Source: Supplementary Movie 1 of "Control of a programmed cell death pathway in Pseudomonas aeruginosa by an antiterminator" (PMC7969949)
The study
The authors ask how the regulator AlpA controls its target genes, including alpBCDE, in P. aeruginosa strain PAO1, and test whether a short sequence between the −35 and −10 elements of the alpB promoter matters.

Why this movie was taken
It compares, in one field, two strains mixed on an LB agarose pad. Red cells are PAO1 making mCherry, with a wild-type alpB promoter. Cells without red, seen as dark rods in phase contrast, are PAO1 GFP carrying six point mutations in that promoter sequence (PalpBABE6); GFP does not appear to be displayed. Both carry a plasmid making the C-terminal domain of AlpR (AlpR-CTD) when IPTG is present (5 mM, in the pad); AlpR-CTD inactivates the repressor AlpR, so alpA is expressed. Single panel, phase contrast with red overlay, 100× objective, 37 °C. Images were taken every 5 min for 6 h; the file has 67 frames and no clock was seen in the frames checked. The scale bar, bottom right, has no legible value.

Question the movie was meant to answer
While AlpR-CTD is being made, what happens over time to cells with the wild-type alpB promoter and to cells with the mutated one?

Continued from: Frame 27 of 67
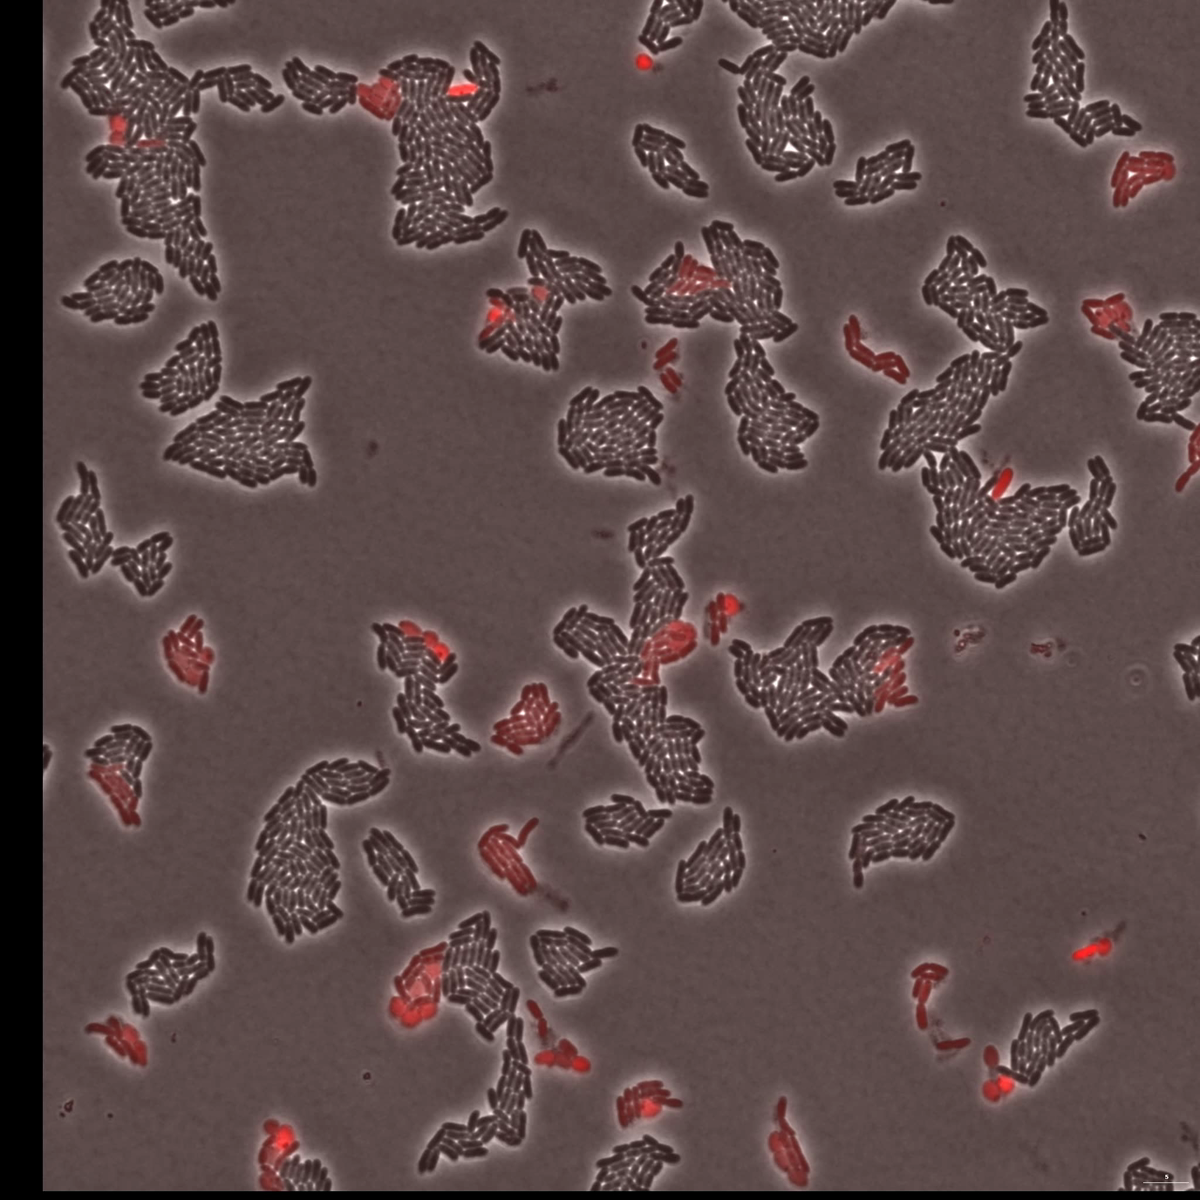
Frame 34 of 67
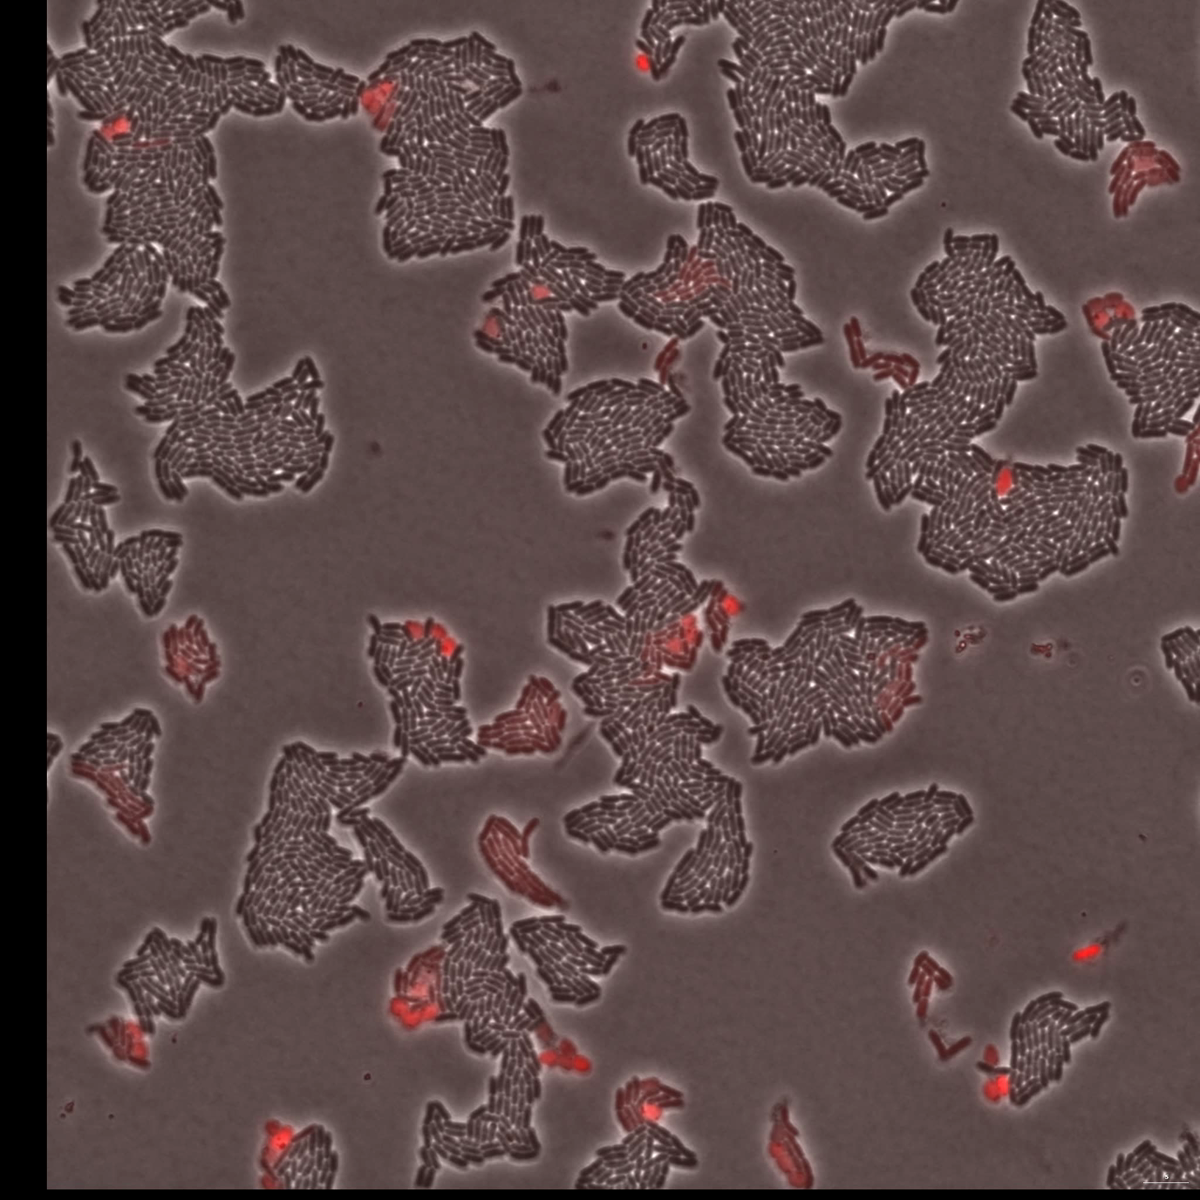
Wild-type growth is now roughly balanced by lysis, while the mutants keep multiplying and their microcolonies fuse. Two bright mCherry rods embedded among mutants show where arrest can lead. One holds its length for at least 10 min, then vanishes within the next 10 min, and mutants grow into its space. The other shortens and widens but keeps its mCherry, so its wall is probably giving way while its inner membrane still holds. This supports arrest as a step toward death, rather than stable dormancy.

Wild-type fates remain mixed. A bright isolated pair loses one cell, and a small cluster of rods shrinks to a few cells beside faint residue, yet other mCherry clusters still add rods, which probably have less Alp output so far. The isolated sphere still keeps its mCherry even as mutants press against it, so contact does not quickly burst a weakened cell.

Mutants touching these deaths show no visible rounding. Their advantage therefore grows from continued division, plus space left by lysed wild-type cells.

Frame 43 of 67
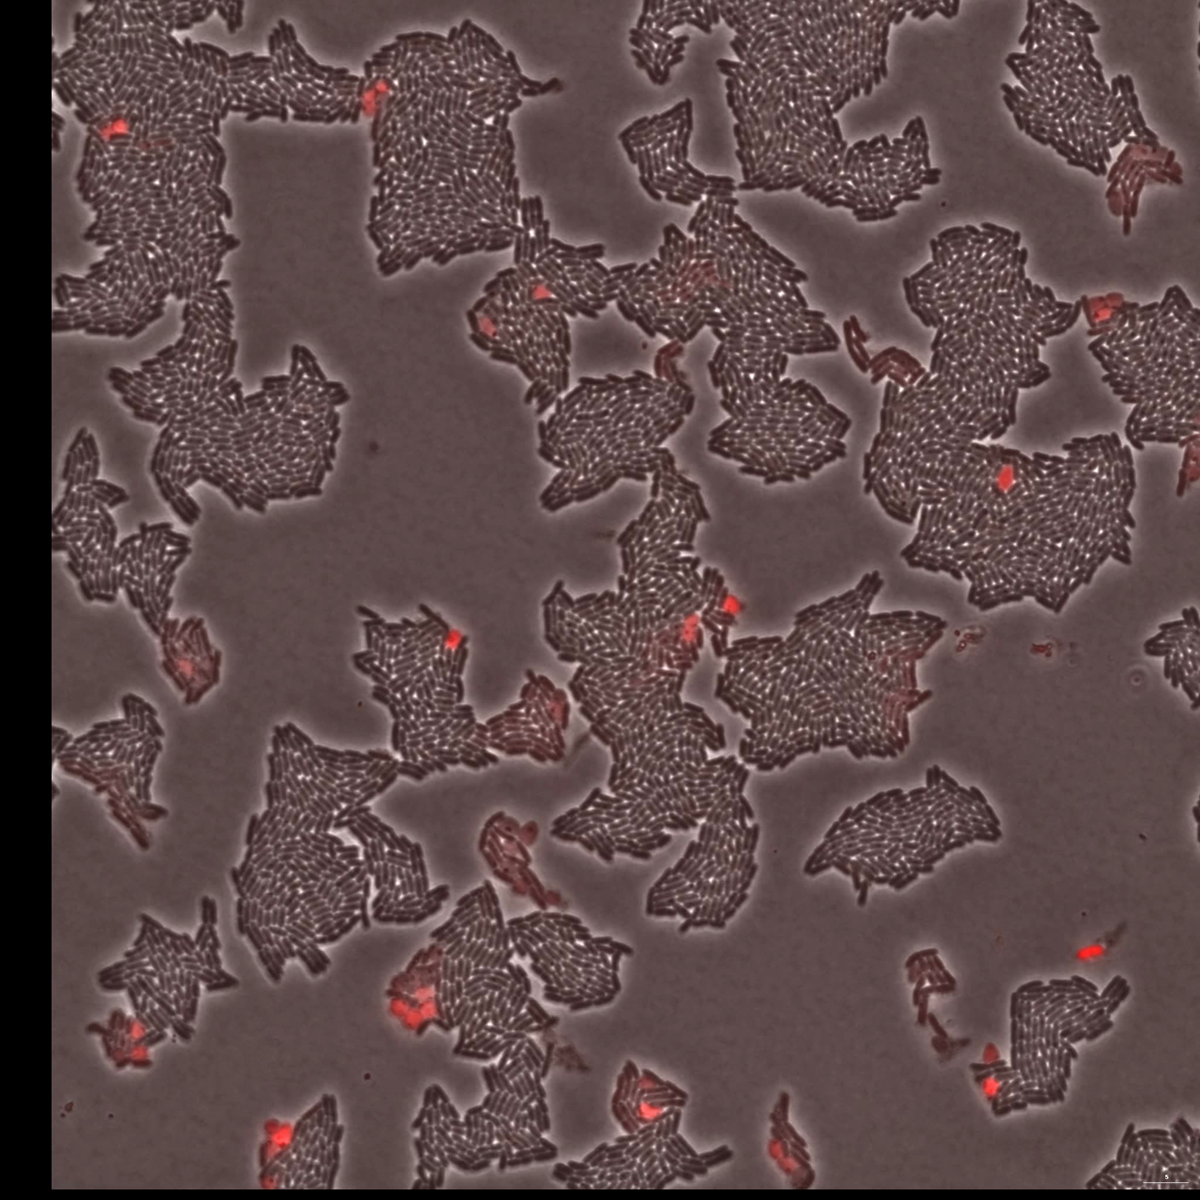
Wild-type lysis now outpaces growth, so mCherry clusters shrink or stall. The rounded cells beside one mutant microcolony collapse in turn over about 25 min, leaving faint residue. In a row of bright cells on another mutant colony's edge, two neighbours disappear within about 10 min until one remains. The isolated sphere of the first pair to round also bursts, having held its mCherry for nearly three hours. A previously rod-filled cluster now contains rounded cells and fewer rods, so lineages that had been growing are also reaching the lethal state. Yet the widened cell embedded among mutants keeps its mCherry for the whole 45 min, showing again that wall failure need not bring quick rupture.

Mutants keep expanding and fusing around these deaths without visible rounding, but growth is slowing: one isolated colony gains only about 1.5-fold in area over the interval. Its cells end about a fifth shorter, so division may be outrunning elongation. Crowding and local nutrient or oxygen limitation are plausible causes, as in other dense bacterial colonies; a mild cost of induction cannot be excluded.

Wild-type families that kept growing have become much dimmer, while non-growing bright cells in the same field hold their signal. That argues against bleaching; growth has probably diluted mCherry faster than it was made. Dimming alone therefore does not mean lysis.

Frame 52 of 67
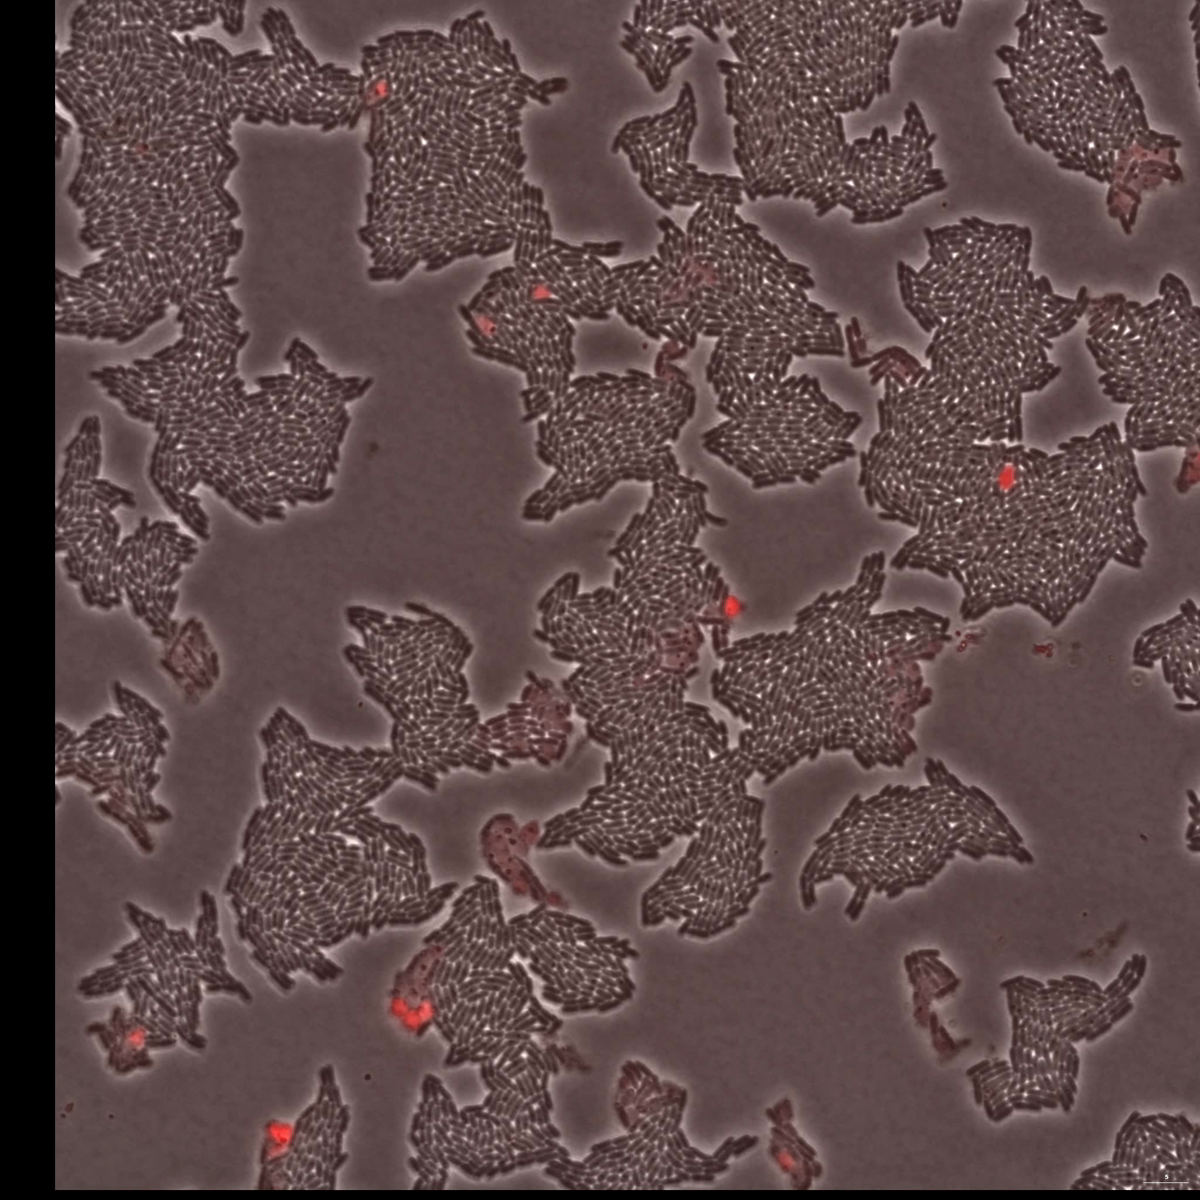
The Alp program has now reached most of the remaining wild-type lineages, and replacement growth has nearly stopped. Several mCherry clusters change from packed, dense rods into pale, rounded patches in which few separate rods remain, so wall failure and loss of cytoplasm are spreading through whole families. The weak mCherry left there may be in dying cells or trapped in residue.

The brightest cells also fall one by one. Two vanish within the first 10 min, and at the edge of one mutant colony a bright cell is lost at least several minutes before its dimmer neighbour. Yet the widened cell embedded among mutants still keeps its mCherry, as do a few others, so rupture remains unpredictable even after long arrest.

Mutants stay rod-shaped beside these deaths and fill some vacated space, though their colonies enlarge only modestly. That slowing fits crowding or nutrient limitation, and slower growth may also lengthen survival of the last wild-type cells.

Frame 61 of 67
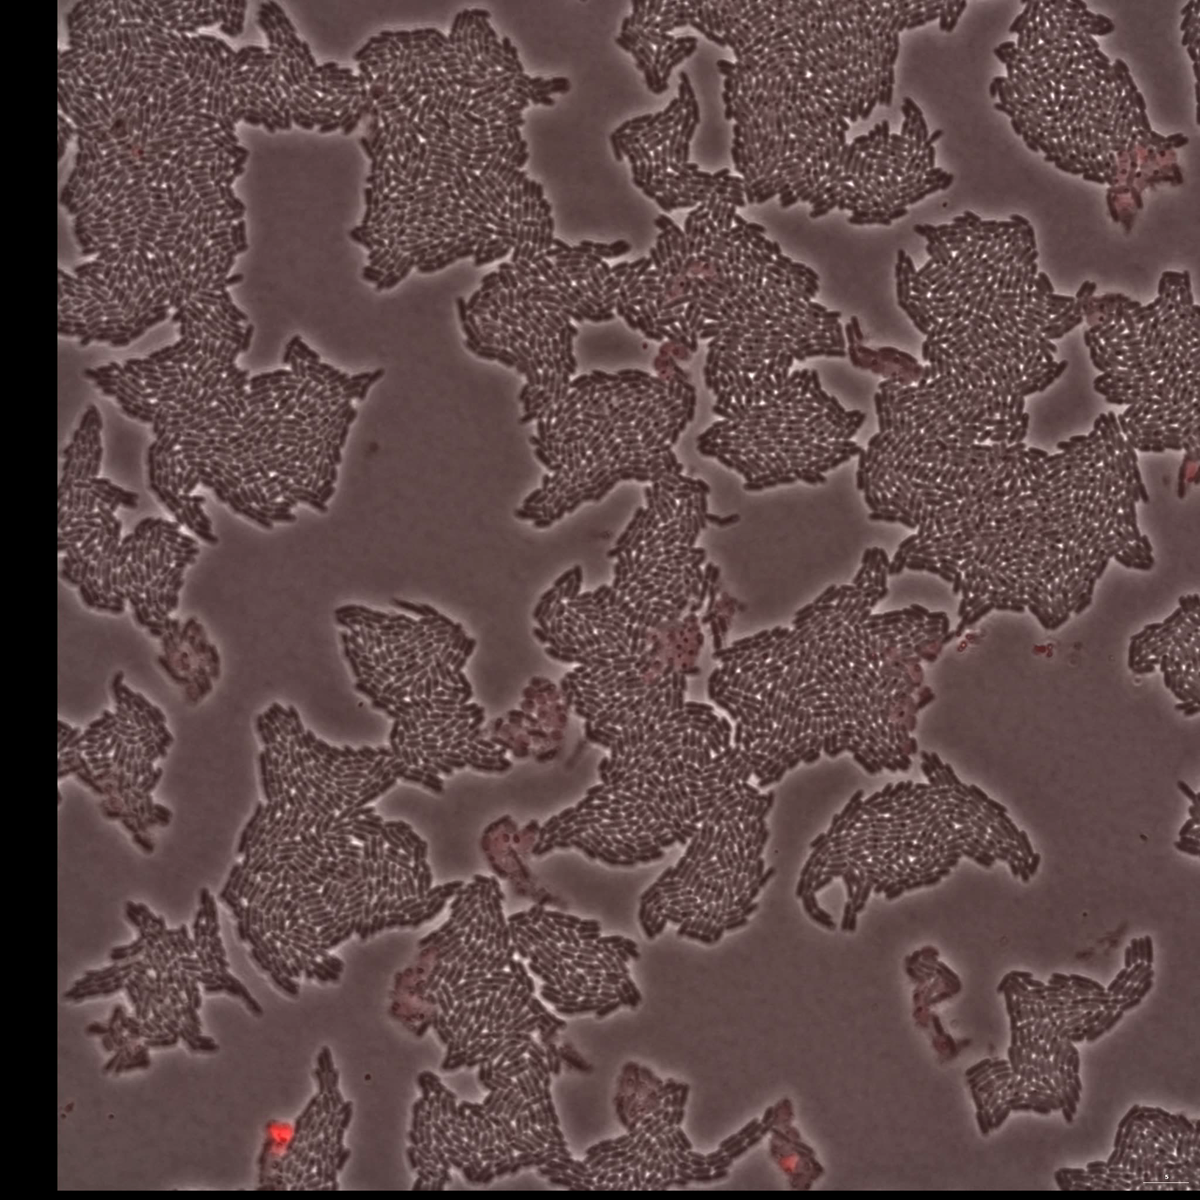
The wild-type population is now close to elimination, as even its long-arrested, still-intact cells lose their membranes. One bright mCherry cell at a colony edge disappears within the first 5 min. Four more, in separate colonies, vanish during one later 10 min span, including the widened cell embedded among mutants; mutants then occupy its space. Its long survival was therefore delayed lysis, not escape. A bright group beside another colony is lost piece by piece, the last cell surviving about 35 min or more. Only two conspicuous bright patches remain.

The last packed wild-type clusters also turn from distinct rods into pale, rounded patches. Their faint mCherry probably sits in dying cells or trapped residue, since these patches no longer grow.

Mutants stay phase-dense and rod-shaped and their colonies enlarge only slightly, so wild-type death continues although mutant growth has slowed. Products already made before growth slowed could be enough to finish the killing.

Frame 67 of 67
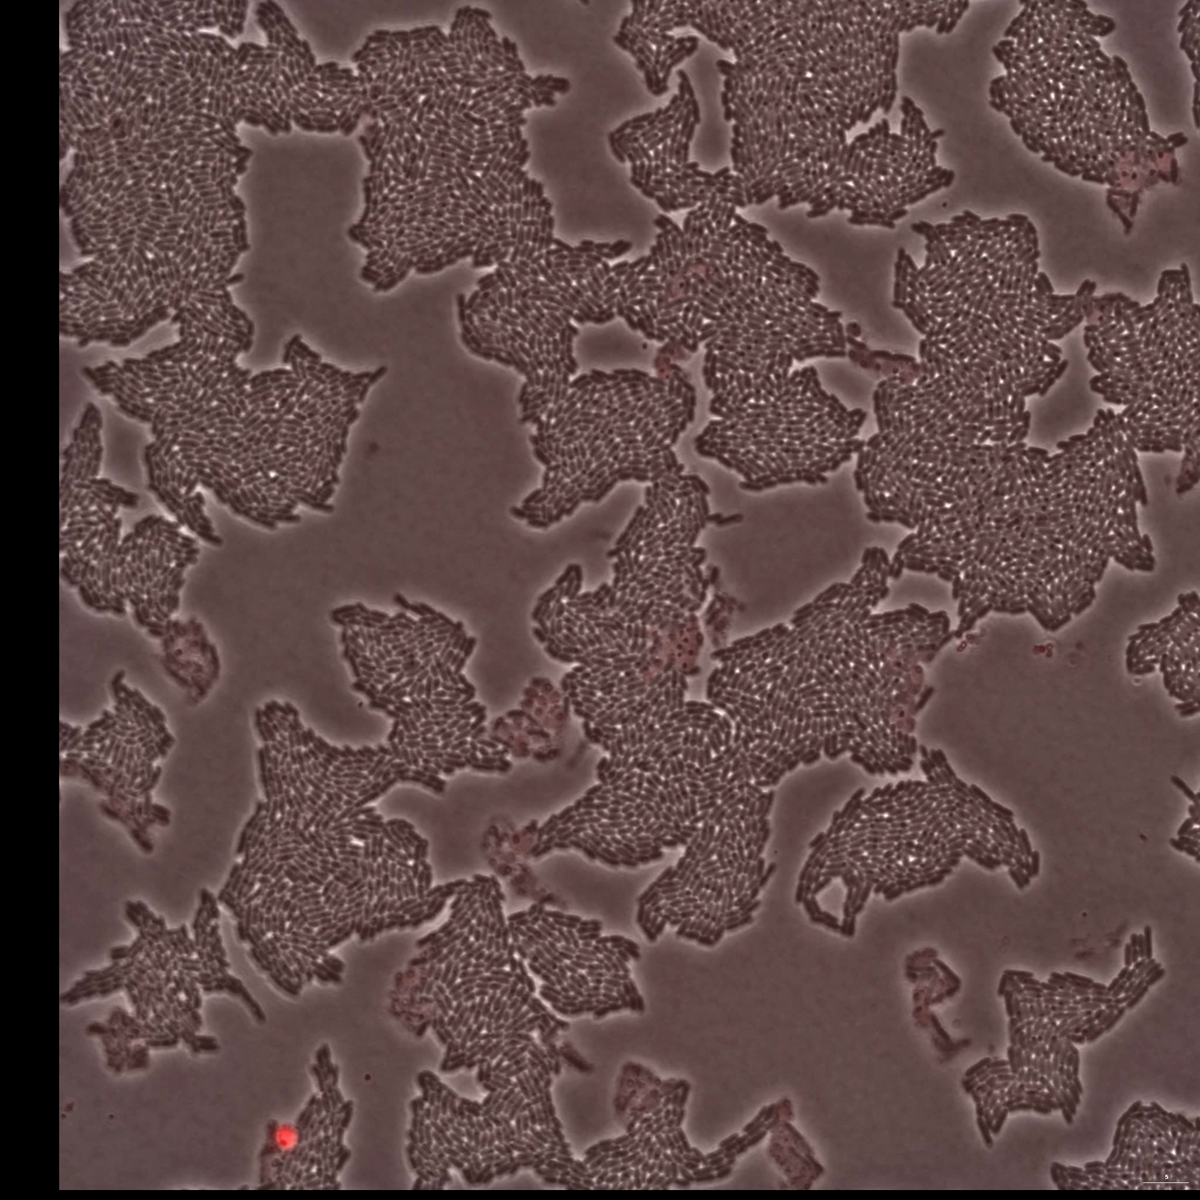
The wild-type population ends almost wholly lysed or emptied. One of the last two bright mCherry patches is lost within about 5 min. The other, beside a mutant colony, is the large body that formed early on when two sisters swelled and merged. A dimmer neighbour fades from it, contact with the mutants loosens, and it relaxes from a squeezed outline to a smooth sphere. Its wall failed long before; its inner membrane has now held mCherry for more than four and a half hours. Several packed, faint wild-type patches also break into rounded bodies and residue, so dying families keep coming apart after growth stops. A few small, faint spheres persist, and one isolated wild-type family still includes some phase-dense rods with barely detectable mCherry, so a few cells may remain intact, but I see no wild-type regrowth.

Mutants stay as dense rods and barely expand, though the narrow gap between two central colonies nearly closes, so some growth or rearrangement continues.

With AlpR-CTD supplied to both strains, death follows the intact alpB promoter. This fits the six bases being needed for AlpA to switch on lethal alpBCDE expression. The movie shows fate, not transcription, and cannot confirm equal AlpR-CTD or AlpA levels in the mutants.

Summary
AlpR normally represses alpA. IPTG-induced AlpR-CTD inactivates AlpR in both strains, so AlpA should be made and, through an intact promoter, let RNA polymerase read into lethal alpBCDE (AlpA is an antiterminator, PMC9371919); none of these steps is visible here. By frame number, both strains grow and divide for the first 5 min. The first wild-type cell rounds up at about 10 min, and others round up or lyse by 15 min. By 40 min some wild-type cells are dying, others stall and brighten with mCherry, and others still divide. Rounded cells often keep mCherry, so the wall probably fails before the inner membrane; other cells empty while still rod-shaped. Lysis roughly balances wild-type growth near 165 min and exceeds it by 210 min. At 255 min most wild-type families are pale and collapsing, and by 330 min residue, one bright sphere, a few faint bodies and a few dense rods remain. Mutants roughly double every 40–45 min until about 135 min and fuse into large colonies. They slow from about 165 min and barely expand after 255 min, probably from crowding or nutrient limitation.

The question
While AlpR-CTD is induced, wild-type cells stop multiplying and lyse at widely different times, whereas mutants stay rod-shaped and multiply, with only rare death. The movie answers this clearly for cell fate: frame 1 shows both strains intact, frames 3 and 4 the first wild-type failures, frame 27 mixed wild-type fates beside growing mutants, and frames 52 and 67 near-complete wild-type loss. Shared conditions and healthy mutants touching dying cells argue against a general pad effect. It answers the mechanism only partly. alpBCDE transcription, AlpA and AlpR-CTD are not measured, and the strains also differ in their fluorescent marker, with no marker swap shown.

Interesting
1. Wild-type cells lose wall shape and membrane integrity in either order. Spheres last from about 20 min to over four and a half hours; the longest-lived arose at about 50 min, when two sisters swelled and merged, and survives to the end. Alp proteins might attack both layers, with dose setting the order. I am confident of the two routes, not of the cause. Single alpB–E deletions, a membrane-leak dye and a peptidoglycan label would test this.

2. Some stalled wild-type cells brighten and survive up to hours before lysing, while families that kept growing become dim. Bleaching is an unlikely cause, because non-growing bright cells hold their signal for over two hours under the same imaging. Arrest may stop mCherry dilution, and growing families may make less mCherry. I am fairly sure of the pattern, unsure of the reason. An alpB reporter with lineage tracking and a second constitutive marker would help.

3. One isolated unmarked rod hardly grows for 20 min, then becomes a ghost at about 25 min, much like arrested wild-type cells, while most mutants thrive. Residual promoter activity, another AlpA target such as the peptidoglycan amidase gene ampDh3 (PMC9998450), or ordinary background death could explain it; a single event makes this weak. Counting mutant deaths with and without IPTG, and in an alpBCDE deletion, would decide.

